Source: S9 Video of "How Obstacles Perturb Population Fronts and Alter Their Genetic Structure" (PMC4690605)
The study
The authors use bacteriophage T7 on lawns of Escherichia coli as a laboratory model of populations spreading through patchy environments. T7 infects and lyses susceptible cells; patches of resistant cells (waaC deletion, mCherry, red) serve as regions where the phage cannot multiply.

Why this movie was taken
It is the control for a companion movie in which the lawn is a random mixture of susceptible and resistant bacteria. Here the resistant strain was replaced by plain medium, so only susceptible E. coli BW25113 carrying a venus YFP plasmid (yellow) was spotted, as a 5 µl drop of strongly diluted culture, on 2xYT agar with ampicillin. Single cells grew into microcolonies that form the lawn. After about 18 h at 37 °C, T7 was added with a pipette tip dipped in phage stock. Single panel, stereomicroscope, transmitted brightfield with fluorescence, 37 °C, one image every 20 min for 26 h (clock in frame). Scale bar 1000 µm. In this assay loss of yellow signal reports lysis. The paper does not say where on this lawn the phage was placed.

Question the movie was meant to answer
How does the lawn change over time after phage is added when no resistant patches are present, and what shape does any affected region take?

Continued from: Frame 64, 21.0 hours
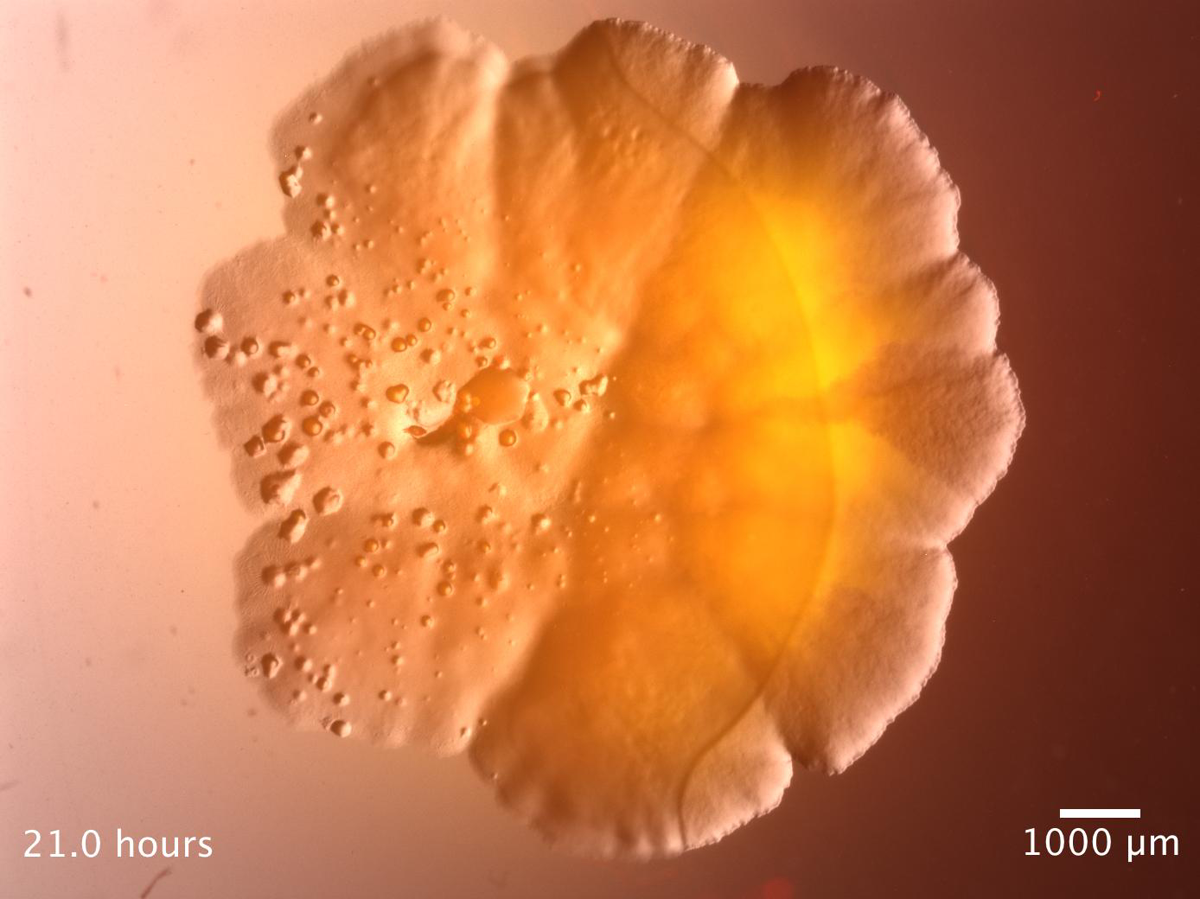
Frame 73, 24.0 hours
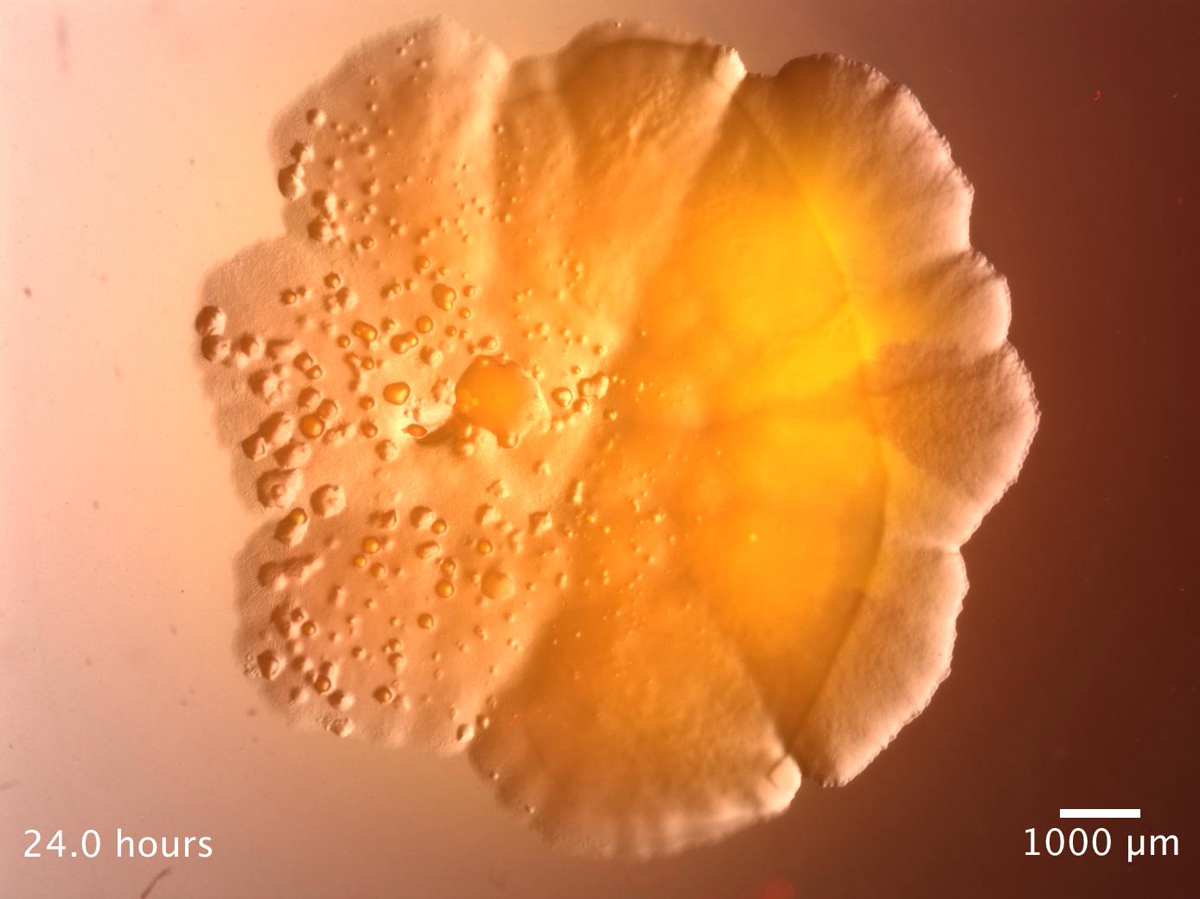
T7 has nearly finished off the top and bottom lobes. Along their rims lysis again ran about twice as fast as inside, near 0.45 mm/h, leaving intact only small corners beside the grooves. Through the thick interior the front gained roughly 0.5-0.7 mm, its usual 0.2 mm/h, while uninfected lobes grew only about 0.2 mm.

Venus remains strong just behind the front in these thick colonies, so the relief edge, not loss of yellow, marks the current limit of visible lysis there. The older lysed centre is even regaining yellow, by 15-20% in 3 h against about 7% in nearby agar. Growing survivors or late maturation of Venus could contribute, but exposure cannot be ruled out. The front is also entering a wedge-shaped, Venus-poor lobe, probably a clone with reduced expression, where Venus will report lysis poorly.

Presumed survivors have multiplied, with many new small spots in the upper left-hand lobe. By contrast, the bumps in the top lobe did not enlarge; they merged into a low ridge trailing toward the groove, as folds in lysed material would. Several older domes, and the disc beside the crater, now about 1.1 mm wide and engulfing neighbouring domes, look richer in Venus. This favours living descendants of the lawn, the disc perhaps mucoid, although domes can also concentrate light.

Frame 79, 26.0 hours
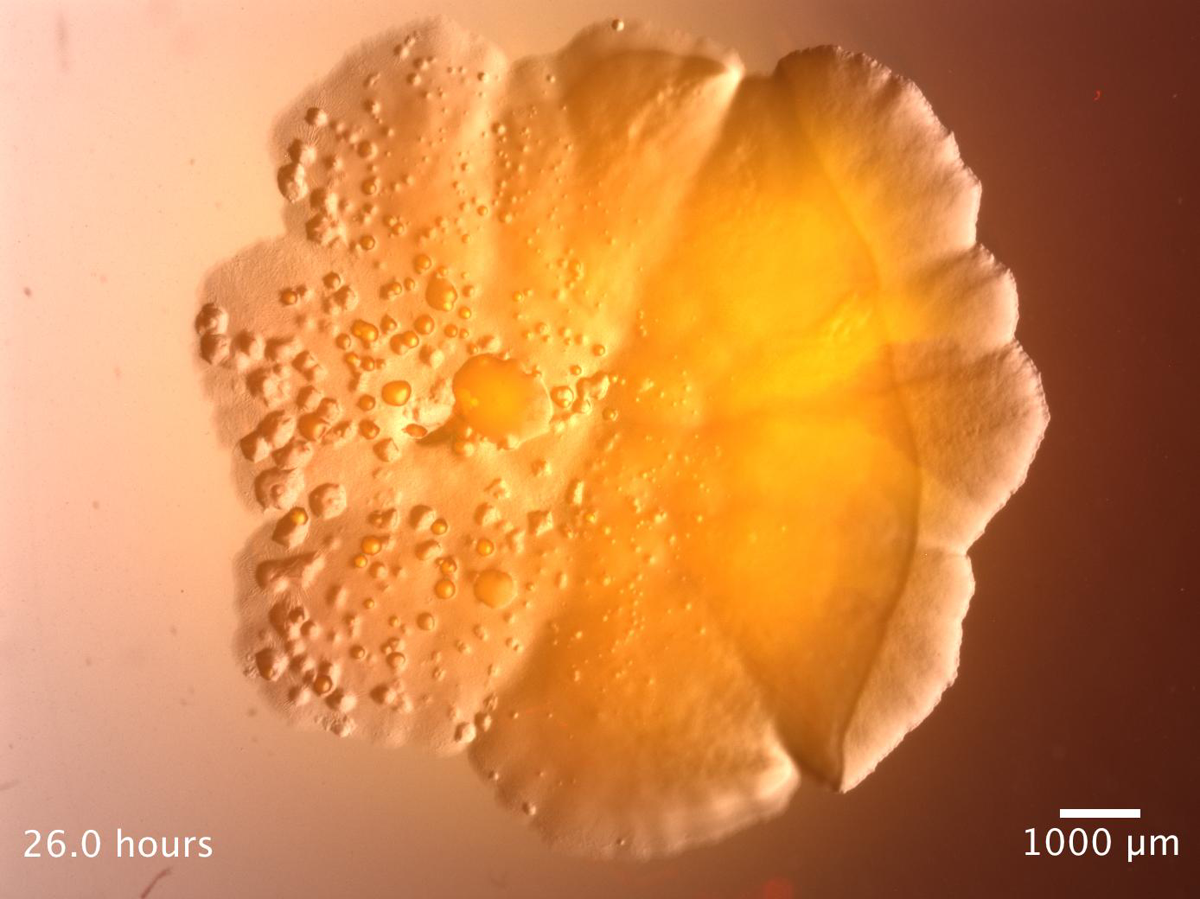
T7 remains a single connected wave to the end of the movie, and most of the lawn is now behind its front. The last intact corners of the top and bottom lobes disappeared within the first hour. Lysis crossed the adjoining grooves into the next lobes, again showing that colony boundaries do not stop it. The thick interior yielded another 0.4-0.5 mm, still 0.2 mm/h or slightly more, so 26 h on, hosts ahead still support phage multiplication. Uninfected lobes gained only about 0.1 mm and survive as a strip 1-1.6 mm wide along most of the far rim.

Strong Venus still lingers behind the relief edge, and the lysed centre, dimmest at about 17-18 h, has kept brightening, so yellow alone would underestimate the spread. Presumed resistant survivors keep appearing as small domes in the lysed upper left-hand, central and bottom colonies, while older ones change little, perhaps short of nutrients.

Without resistant patches, the affected region began nearly circular, then became a smooth arc clipped by the lawn edge and bent forward along fast rims.

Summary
T7 binds susceptible *E. coli*, replicates and bursts them, and its progeny probably diffuse to neighbouring hosts, so local cycles of infection add up to a travelling wave. The lawn began (0 h) as merged microcolonies with a torn spot that is the likely inoculation site. Lysis was faintly outlined there by about 1 h and had formed a plaque just over 2 mm wide by 3 h. The plaque was nearly circular and 3.5 mm wide at 6 h, reached the nearest rim by about 8.3 h, then crossed the central colonies as an arc. In the thick interior it held about 0.2 mm/h to 26 h, against roughly 0.3-0.5 mm/h in peripheral lobes. Uninfected rims grew more slowly than this (about 0.05-0.1 mm/h), while lysed lobes lost their crisp edges and stopped expanding. Behind the front, lysed lobes then thinned inward from their rims at about 0.1 mm/h. Domed spots, probably resistant survivors, were scattered at 11.7 h and widespread by 21-26 h. At 26 h only a far-rim strip, roughly 1-1.6 mm wide, was visibly intact.

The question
The movie answers the shape question clearly, for this one lawn. Without resistant patches, T7 clears a single, connected, expanding region with a smooth boundary. It is nearly circular at 6 h, an arc clipped by the lawn edge by 15 h, and an arc bent forward along the rim at 21 h. Colony grooves do not visibly stop it. By 26 h most of the lawn lies behind the front, though the far rim is still unlysed when the movie ends.

It only partly explains the changes: the causes of the faster rim spread and of the later thinning are untested. Loss of yellow is also an incomplete guide, because strong Venus lingers behind the relief edge at 21 and 26 h, and the lysed centre brightens again after about 18 h. The effect of resistant patches needs the companion movie.

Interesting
1. *Infection runs faster at the rim.* Peripheral cells may be better fed and yield phage sooner, or thin layers may ease spread. I am confident of the difference, not the cause. Test: measure front speed, burst size and lysis time across lawns of controlled thickness and nutrient supply.

2. *Domed spots grow within lysed lawn.* They are probably resistant mutants feeding on leftover nutrients; similar unmarked domes rise in the lysed lawn of the companion movie. In other work, T7 selection brought up *waaC* mutations, and populations selected with both iron and T7 also gained *rcsA* mutations [PMC10044975]. The disc beside the crater grew from a tiny dome to about 1.1 mm at 24 h, engulfing its neighbours, and may be mucoid. I am fairly confident for the spots, less so for the disc. Test: pick, purify and challenge them with T7, then sequence lipopolysaccharide and capsule-regulation genes.

3. *Venus persists, and partly returns, behind the front in thick colonies.* In the lysed centre, yellow was lowest at about 17-18 h and then rose roughly 30-60% by 26 h, against about 20-25% in bare agar. Deep cells may escape lysis, survivors may regrow, or released Venus may stay fluorescent and finish maturing as oxygen returns. Part of the rise is probably exposure or glare. Test: vertical confocal sections with a membrane-integrity dye, plus viable counts, at fixed exposure.

